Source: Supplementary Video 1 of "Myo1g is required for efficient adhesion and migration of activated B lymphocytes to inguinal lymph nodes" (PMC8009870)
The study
The authors compare B lymphocytes from wild-type and Myo1g-/- mice, activated with LPS + IL-4, and examine their behaviour in lymph node vessels of living mice and in migration and cell-shape assays in vitro.

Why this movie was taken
It is the wild-type example of the intravital imaging. The inguinal lymph node of an anaesthetised wild-type host mouse was injected with the chemokine CXCL13 (100 µl, 25 ng/ml). One hour later, 10 million activated B cells labelled with the DNA dye Hoechst 33342 were injected through the carotid artery, and venules of the node were recorded with an upright microscope (40x objective stated). Single greyscale panel; the Hoechst label marks the transferred cells. No clock or scale bar is visible in the two frames seen, and the frame interval is not stated. The wild-type assignment rests on file order, as no genotype label is seen; the matching Myo1g-/- movie is separate.

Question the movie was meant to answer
How do transferred activated B cells behave in the venules of a CXCL13-treated lymph node?

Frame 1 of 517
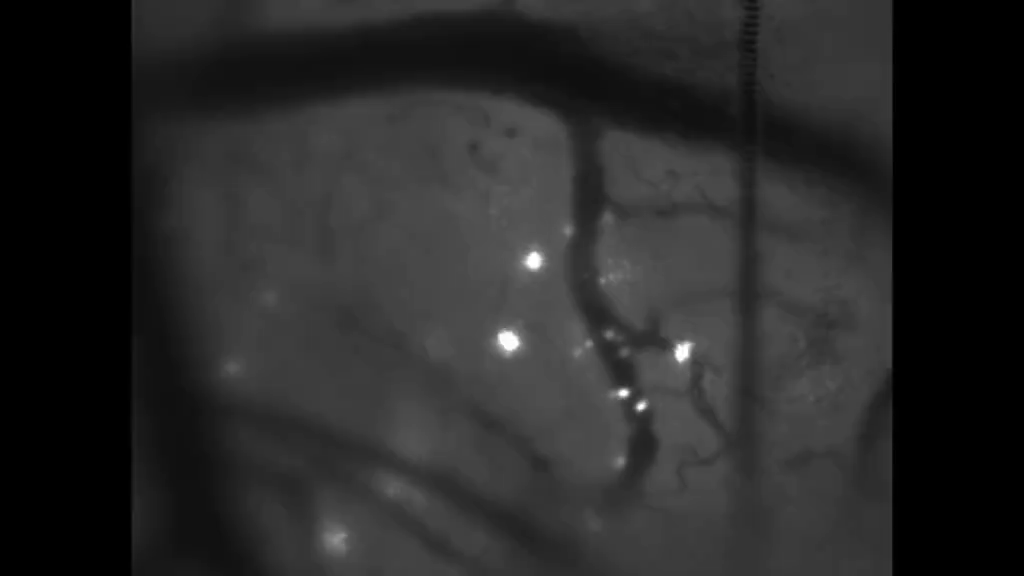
The system is the blood-vessel network of a living lymph node, where circulating lymphocytes leave the blood. Haemoglobin-rich blood makes the vessels dark against the tissue: fine branches join a curved side vessel, probably a venule, which connects to a much larger trunk. If so, blood should drain toward the trunk, though one frame cannot show flow. The straight strand with a ladder-like end is probably an overlying hair, not a vessel.

In lymph node venules generally, lymphocytes tether and roll on selectin ligands. Chemokine on the endothelium then activates their integrins, so they arrest, crawl and cross the wall. The injected CXCL13 should engage CXCR5 on the B cells and favour arrest. Myo1g links plasma membrane to actin, so it could affect how cells deform and hold on under flow; this probably wild-type recording supplies the reference.

Hoechst-labelled B cells have already reached the node. Two strongly labelled cells lie in the lower part of the side venule, fainter ones sit within or along its wall, and an irregular signal, perhaps several cells, occupies a side branch. Two large signals lie away from any clear vessel, perhaps clumps or cells in unresolved capillaries. Rolling, arrested and passing cells cannot yet be told apart.

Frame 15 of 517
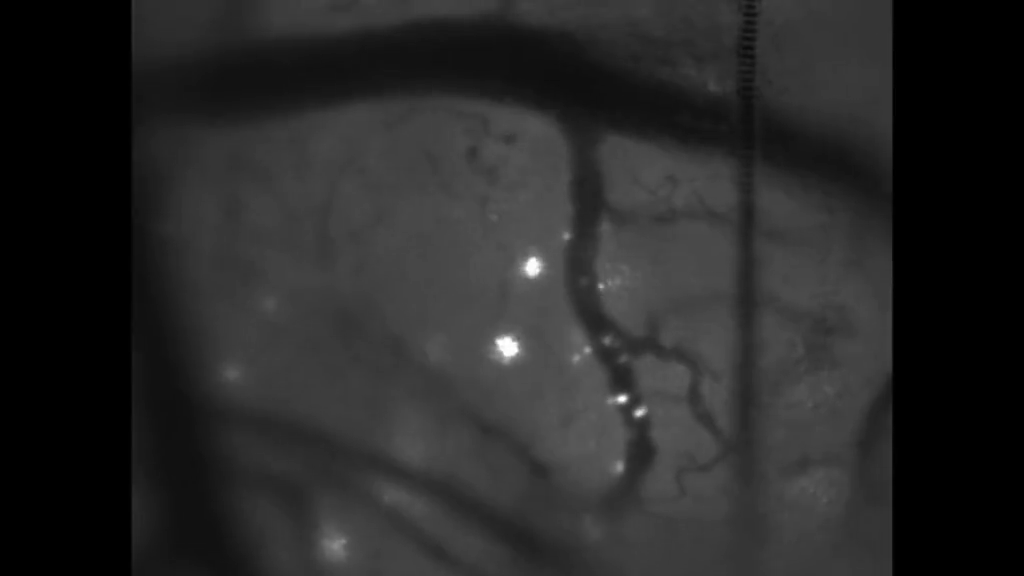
Blood in the side branch probably drains into the venule, because the B cell (or small clump) lodged there moves toward the junction and disappears. A new image appears only about every five frames, so the passage is caught in three positions: the signal advances by about 0.6 of its own length twice, becoming smaller and rounder the second time, and the branch is empty by frame 15. Over frames 2-7 another B cell smears along much of the trunk within one exposure, so the branch cell moves far more slowly than cells in fast flow. Adhesion or a tight fit in a narrow vessel could brake it; whether it pauses between images is not resolved. The signal's shrinkage could mean that part of a clump detached, or that one cell rounded up. Its final exit was not caught. The branch stays dark with blood ahead of and behind the cell, so its clearance does not show that it had blocked flow.

By contrast, the two strongly labelled cells in the lower venule and most fainter ones along its wall hold their places relative to the vessel. They therefore look firmly arrested, consistent with integrin-mediated adhesion, though CXCL13's role is not tested here.

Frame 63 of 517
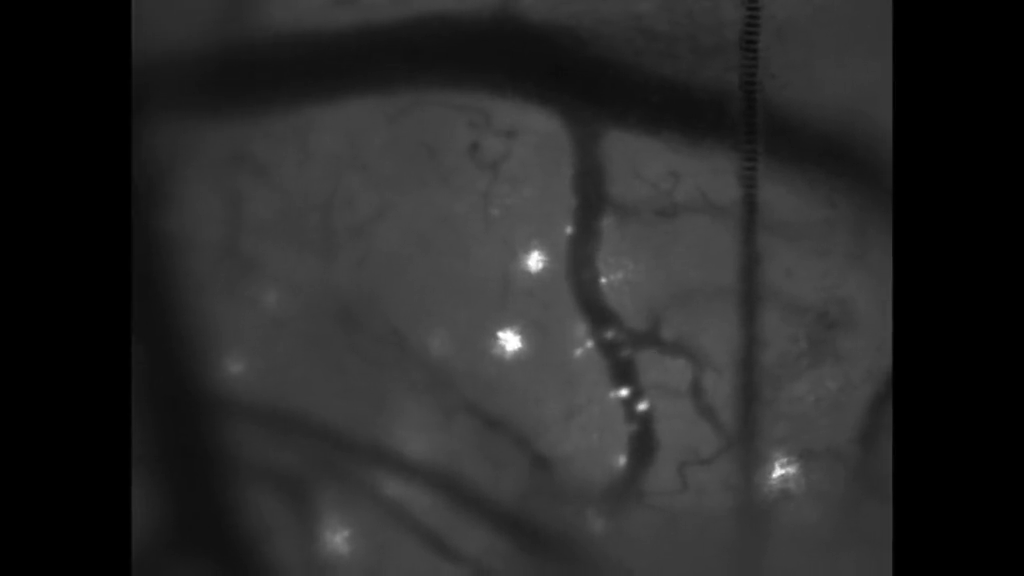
The node is still receiving B cells from the blood, and they divide into passing and retained cells. In the deeper vessel opposite the venule's lower end, three successive images over frames 23-37 catch a blurred, elongated signal progressively farther from the venule. This is probably one B cell in flow, so blood there runs away from the venule's lower end. The smear covers about half the distance to the next position; if speed is steady, each exposure lasts about half of the interval between images. A faint trunk streak at 58-62 marks another fast cell.

A strongly labelled, irregular signal appears beyond the side branch's fine tributaries by frame 18, drawn out at first, and keeps its place from 23 through 63. A B cell or small clump was probably carried in by blood and lodged in a capillary too fine to resolve. Adhesion or simple trapping could hold it, and its spread exceeds that of the venular cells, so it may be a clump or scattered light. This favours the unresolved-capillary explanation for the similar signals away from visible vessels.

The two strongly labelled venular cells and most wall-associated cells keep their places, extending the evidence for firm arrest. None visibly crosses the wall.

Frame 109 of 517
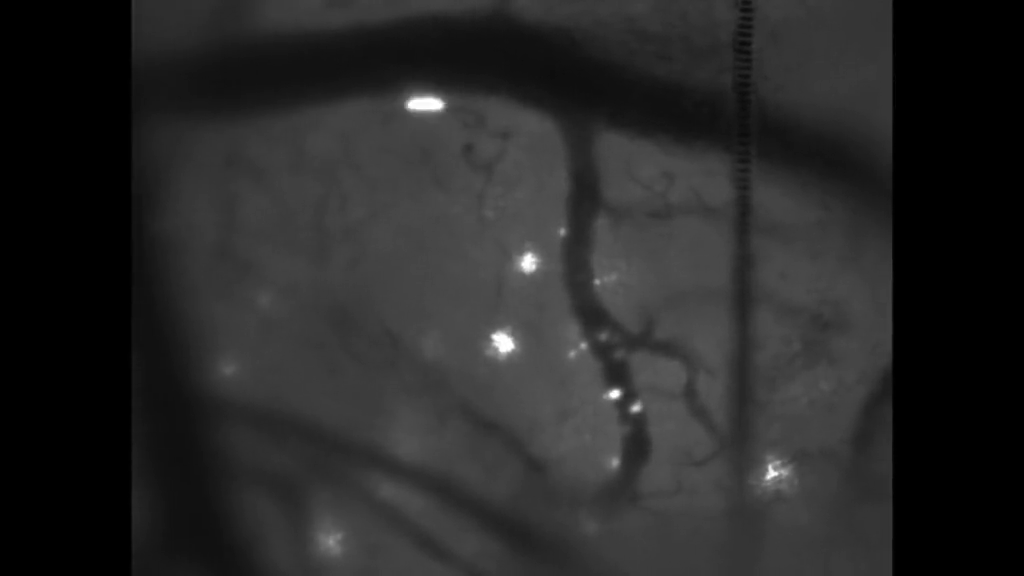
A B cell or small clump travels from deep tissue to the trunk's edge and then along it toward the venule, while an adherent population resists flow. It appears over frames 98-102 as a broad, smeared signal along a faint deep vessel, is compact near the trunk by 103, and by 108-109 is elongated along the trunk's edge. These positions join into one path, with steps shortening from about 110 to 50 units of image distance, so blood probably carries it through a small vessel that reaches and then follows the trunk's edge. Its elongation at 109 could be motion smear or squeezing by the walls. It is not in the trunk's main stream: over frames 83-87 a B cell there leaves a long, thin streak within one exposure. That streak alone does not give direction.

Of the two strongly labelled venular cells, the one nearer the trunk begins to shift slightly toward the wall opposite the side branch from about frame 100, where a fainter lobe already extends from it. This could be the cell drawing toward its own attachment, although the lobe could be a second cell. Its neighbour, most wall-associated cells and the presumed lodged signals stay put. None visibly crosses the wall.

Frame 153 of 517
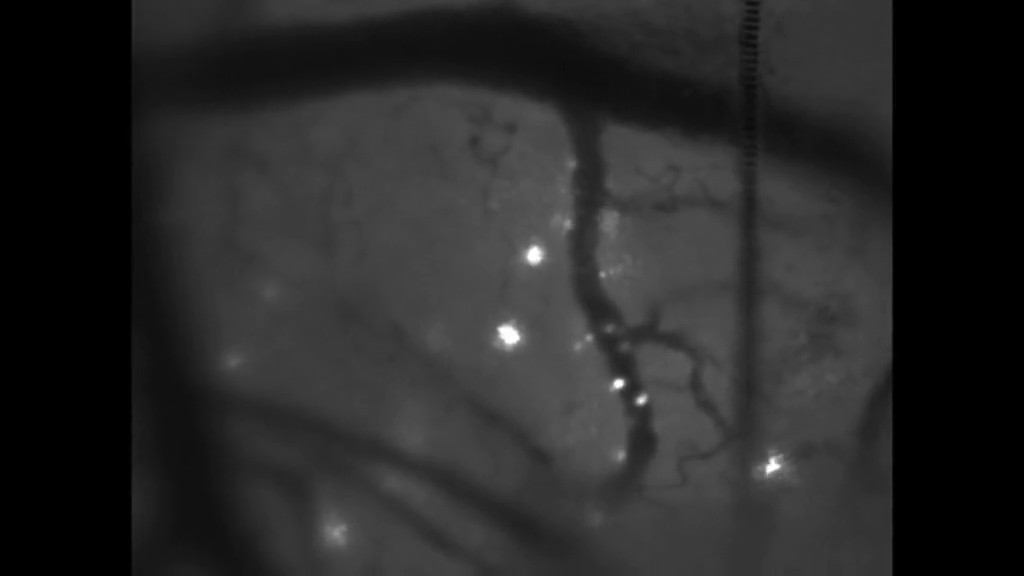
The B cell or small clump at the trunk's edge continues toward the venule mouth, then slows beside the venule. It covers about one and a half of its own lengths in each of the next two images and rounds up as it goes, from elongated at 109 to compact by 118. A wider stretch of vessel, or slower movement with less smear, could explain the rounding.

By frame 123 a mottled glow flanks both sides of the venule's top. It shifts away from the trunk by 131, then more slowly to 153. Blood in the venule absorbs light, so a labelled source beneath it would show mainly at its sides. A companion arteriole could carry it there without reversing venular drainage, though crawling against flow remains possible. The new wall spots may be scattered light rather than newly arrested cells.

One arrested venular cell is not completely fixed. Relative to its neighbour, the cell nearer the trunk has shifted by a little over half its width since about frame 100, first toward the wall, then slightly along it toward the trunk. Its fainter lobe merges with the main signal, consistent with a cell repositioning while still attached. The neighbour moves only with the tissue.

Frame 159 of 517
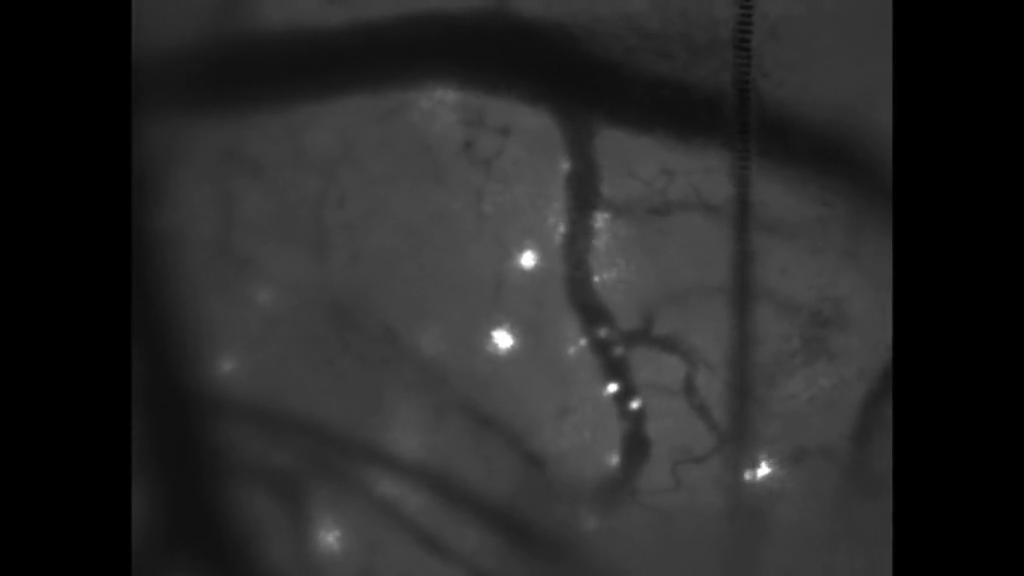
The presumed capillary plug beyond the fine tributaries is beginning to move. By 153 its spread-out signal has drawn together, and at 158-159 a small, rounded part stands apart from the larger irregular one, on the side facing those tributaries. A B cell or clump is probably being drawn into a narrow channel: the small part could be a leading portion of one deforming object, or one cell separating from others. Its position fits drainage toward the venule, but it has not yet entered a visible branch. Since frames 158 and 159 repeat one image, they say nothing about how fast it moves.

A second mottled glow appears at the trunk's edge, away from the venule mouth on the side the earlier cell came from, while the glow flanking the venule persists. The two therefore probably come from separate labelled sources, the new one being a cell or clump partly hidden beneath tissue or the trunk's light-absorbing blood.

The two strongly labelled venular cells remain arrested.

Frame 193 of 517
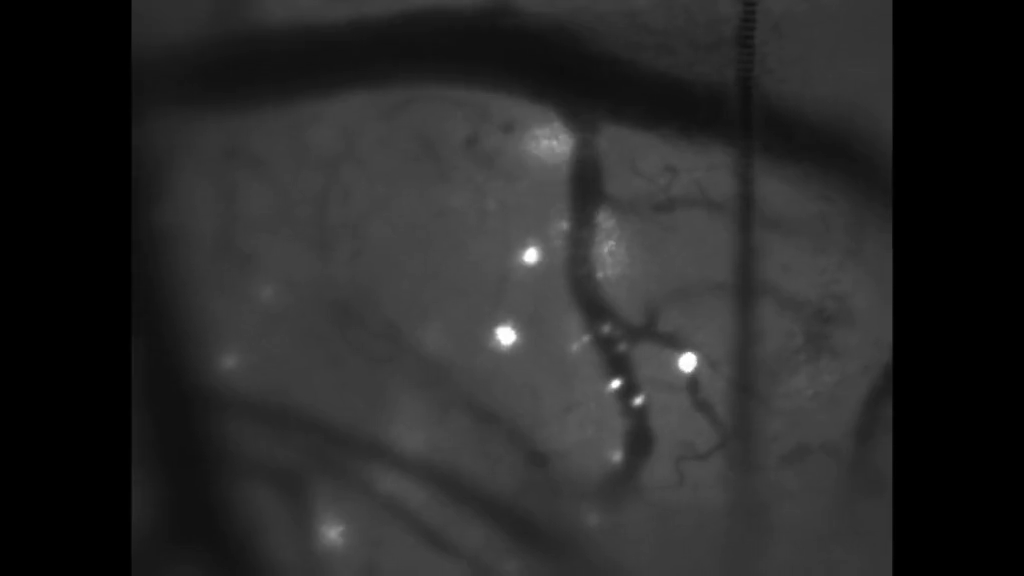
The presumed capillary plug breaks free and enters the side branch, giving the clearest evidence yet that this branch drains into the venule. By frame 170 most of the signal has reached the fine tributaries, with a faint part trailing; at 176 and 182 it is stretched along the narrow channel to more than twice its width, then it becomes round at the bend and nearly stalls through 193. A B cell or tight clump is probably being pushed by blood pressure and deformed by the walls, with adhesion or a tight fit slowing it. Nothing obvious remains at the old site, so the whole object appears to have moved on.

The trunk-edge source condenses from a mottled glow into a compact cell or clump, advances haltingly toward the venule mouth, then becomes diffuse beside it. This retraces the earlier object's route, though more slowly, strengthening the case for an unresolved companion vessel, possibly an arteriole, with depth and scatter changing the cell's appearance.

The earlier venular glow brightens but stays largely in place, and the two strongly labelled venular cells remain arrested.

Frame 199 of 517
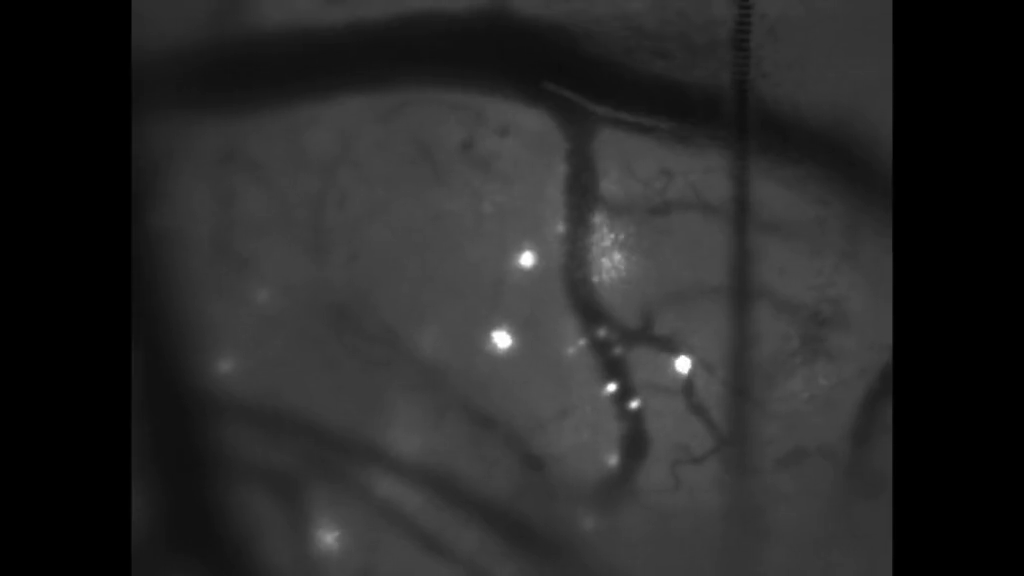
The B cell or clump beside the venule mouth probably moves on to join the earlier source along the same route. Its glow lasts through frame 197, then is gone at 198, just as the glow flanking the venule becomes broader, brighter and more granular. Joining fits the proposed companion vessel, but the first source could have washed away while the second shifted in depth.

At 198 a long, faint streak lies along the trunk's edge across the venule mouth, probably another B cell smeared by fast flow. It is identical at 199 because the two frames repeat one image, so its speed and direction cannot be read from them. It contrasts with the halting movement of the object at the venule mouth, again suggesting that the two travel in different vessels or at different distances from the wall.

The cell or clump in the side branch stays at the bend across this change, so its stall looks real. The two strongly labelled venular cells remain arrested.

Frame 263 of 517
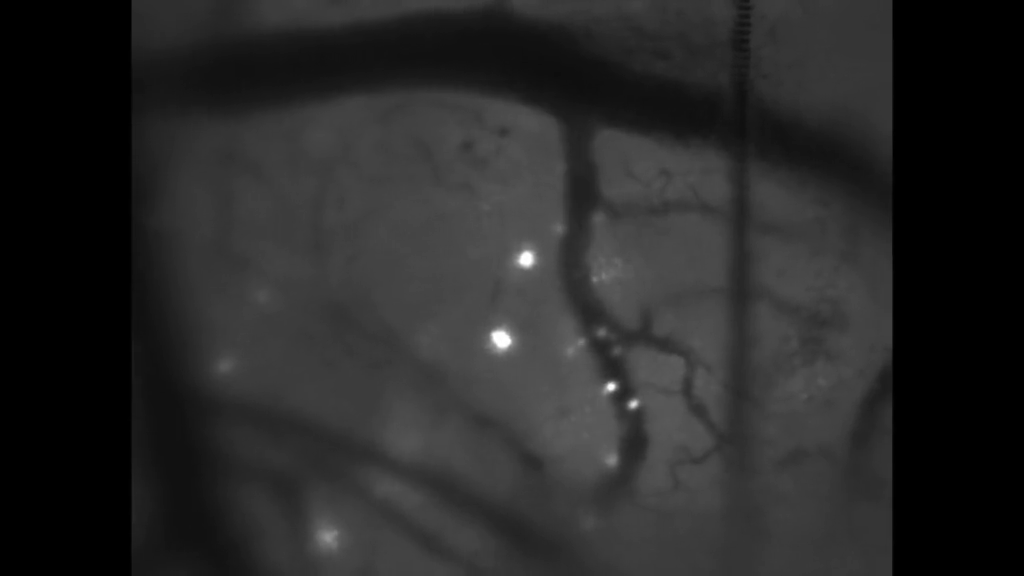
The side branch finally clears, completing its plug's slow passage toward the venule. The B cell or tight clump rounds the bend by frame 210, stalls through 227 and is gone by 228-231, when a long streak runs up the venule from near the branch junction toward the trunk. This is probably the released cell or another B cell in fast flow; the streak's direction is unproven, but the order of events fits venous drainage. A second passage supports it: a streak in the lower venule at 253-257 is followed by one in the upper venule at 258-262 that turns into the trunk. The branch was dark with blood on both sides of the plug throughout, so a slow cell there need not have stopped flow. Several B cells also streak through the trunk over 213-227.

The granular source beside the venule brightens by 220, shifts away from the wall by 231, then fades toward the upper tributary, with a wedge of signal near that tributary's mouth at 242 and none by 243-247. A cell or clump may have passed from the proposed arteriole through capillaries into this tributary, though sinking out of focus would also dim it. The faint patch left beside the wall was already there at frame 1, so it is not evidence of a retained cell.

The two strongly labelled venular cells stay arrested, so the clearance is selective.

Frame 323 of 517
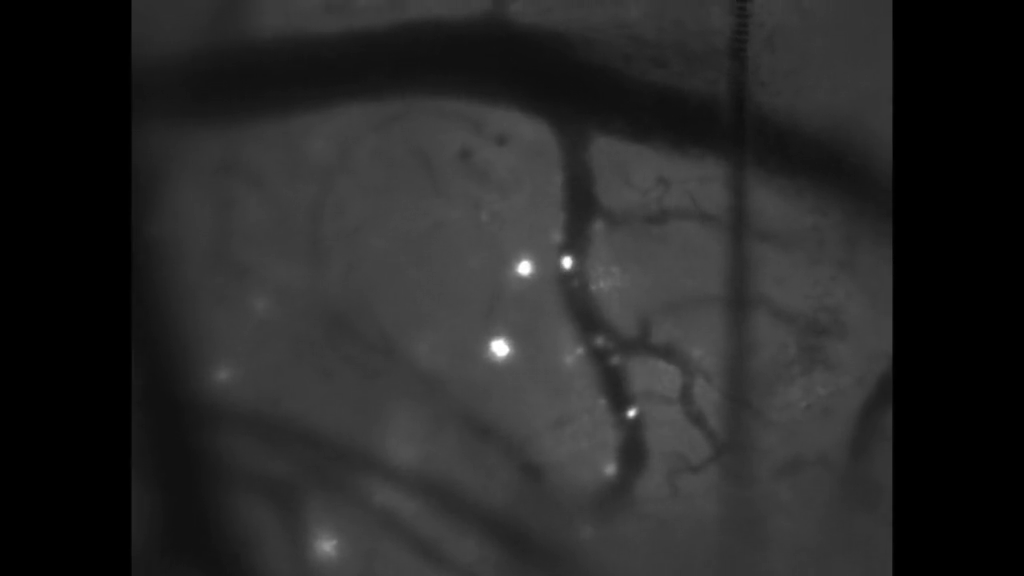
Arrest in the venule proves reversible: one of the two strongly labelled B cells probably lets go and travels toward the trunk. It creeps before release, moving about one of its own widths toward the trunk between about 285 and 307 and dimming as it goes. At 308 its site is empty, and a compact, bright cell sits some nine widths farther along, against the wall opposite the side branch. By 323 it has advanced only about two to three more widths. A quick run followed by slow progress suggests that adhesive bonds failed and new ones formed. A different cell arriving as the first washed away is possible, but the preceding creep and the timing favour one cell.

Slow rolling looks likelier than crawling. The cell now moves about one width per image, whereas the streaking cell at 231 covered nearly twenty within one exposure. B cells crawling around such venules elsewhere move about 4 µm/min (PMC9715433); at that pace each image would be over a minute apart, and blood in this venule would be implausibly slow. The estimate assumes a cell about 8 µm wide and evenly spaced images.

The other strongly labelled venular cell stays arrested, so adhesion differs between neighbours in the same vessel. A long streak in the trunk at 283 shows that another B cell is still in fast flow.

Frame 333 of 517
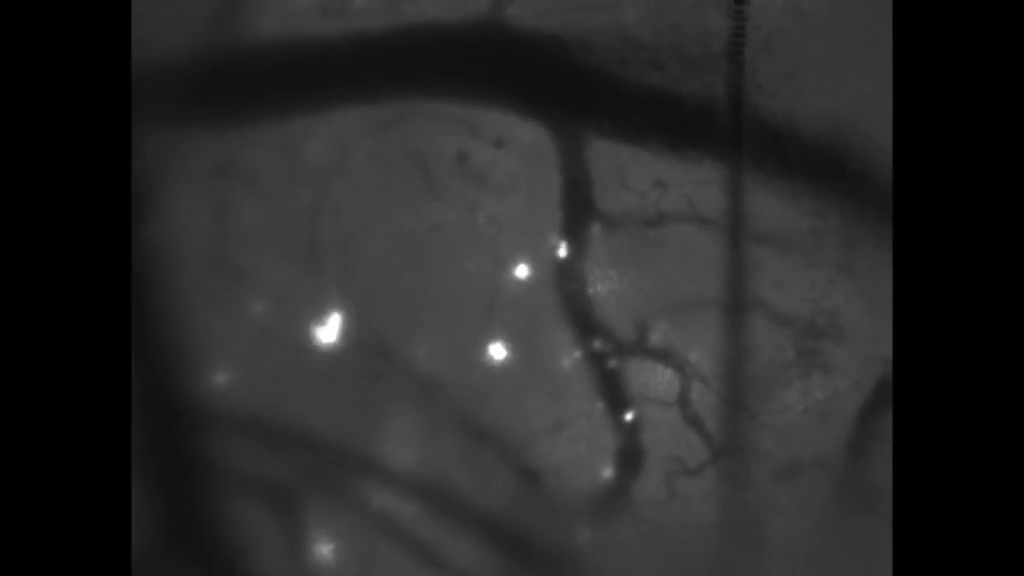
The released B cell keeps moving slowly toward the trunk while staying against the venule wall, so adhesion is braking it without stopping it. It advances about one cell length in two similar steps, one by 328 and one by 333. Its Hoechst signal lies across the vessel at 328, then becomes elongated and uneven along the wall at 333. Tumbling during slow rolling, or a nucleus deforming as the cell crawls, could explain this; images repeat between steps, so I cannot choose. It has not clearly crossed the wall.

Deeper in the node, a faint streak lies along the out-of-focus vessel at 328. By 333 it has gone, and an intense, two-lobed signal, probably a B-cell pair or small clump, sits near that vessel's far end from the venule. It may be the same object, smeared by flow and then slowed or lodged, but a separate arrival is possible, and retention is not yet shown.

The other strongly labelled venular cell remains arrested.

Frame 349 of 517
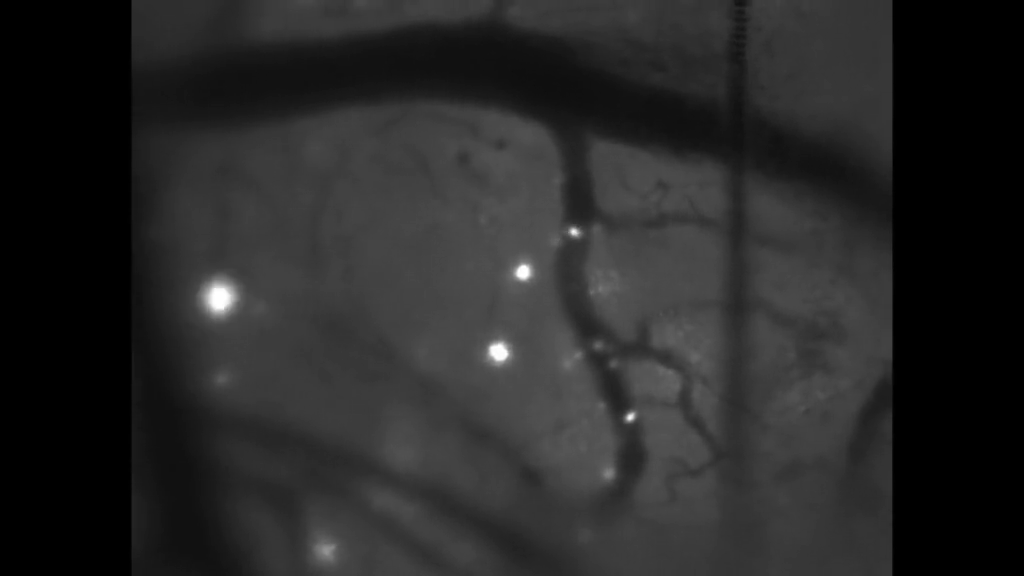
Flow is carrying the deep two-lobed pair or clump of B cells through the node, so it was not lodged. Over three new positions it travels roughly four of its own widths, first away from the venule along the line of the out-of-focus deeper vessel, then, by 348, bending toward the trunk. An unresolved vessel probably carries it, leading blood away from the venule's lower end. The clump changes from two-lobed to oval, then round with a wider halo. Tumbling or wall deformation could explain this, while a change in depth would enlarge the halo. Its restrained advance, without long smearing, suggests a tight fit or intermittent adhesion.

The released venular B cell advances about two of its own widths, reaching the upper tributary's mouth with steps that shrink as it arrives. It now overlies the lumen rather than the wall's edge, perhaps by moving around the vessel's circumference. Its continued slow progress fits braking by adhesion, with slow rolling still likelier than crawling. Its former neighbour stays arrested.

A faint mottled signal has been building on both sides of the side branch, so another labelled source may be approaching beneath it.

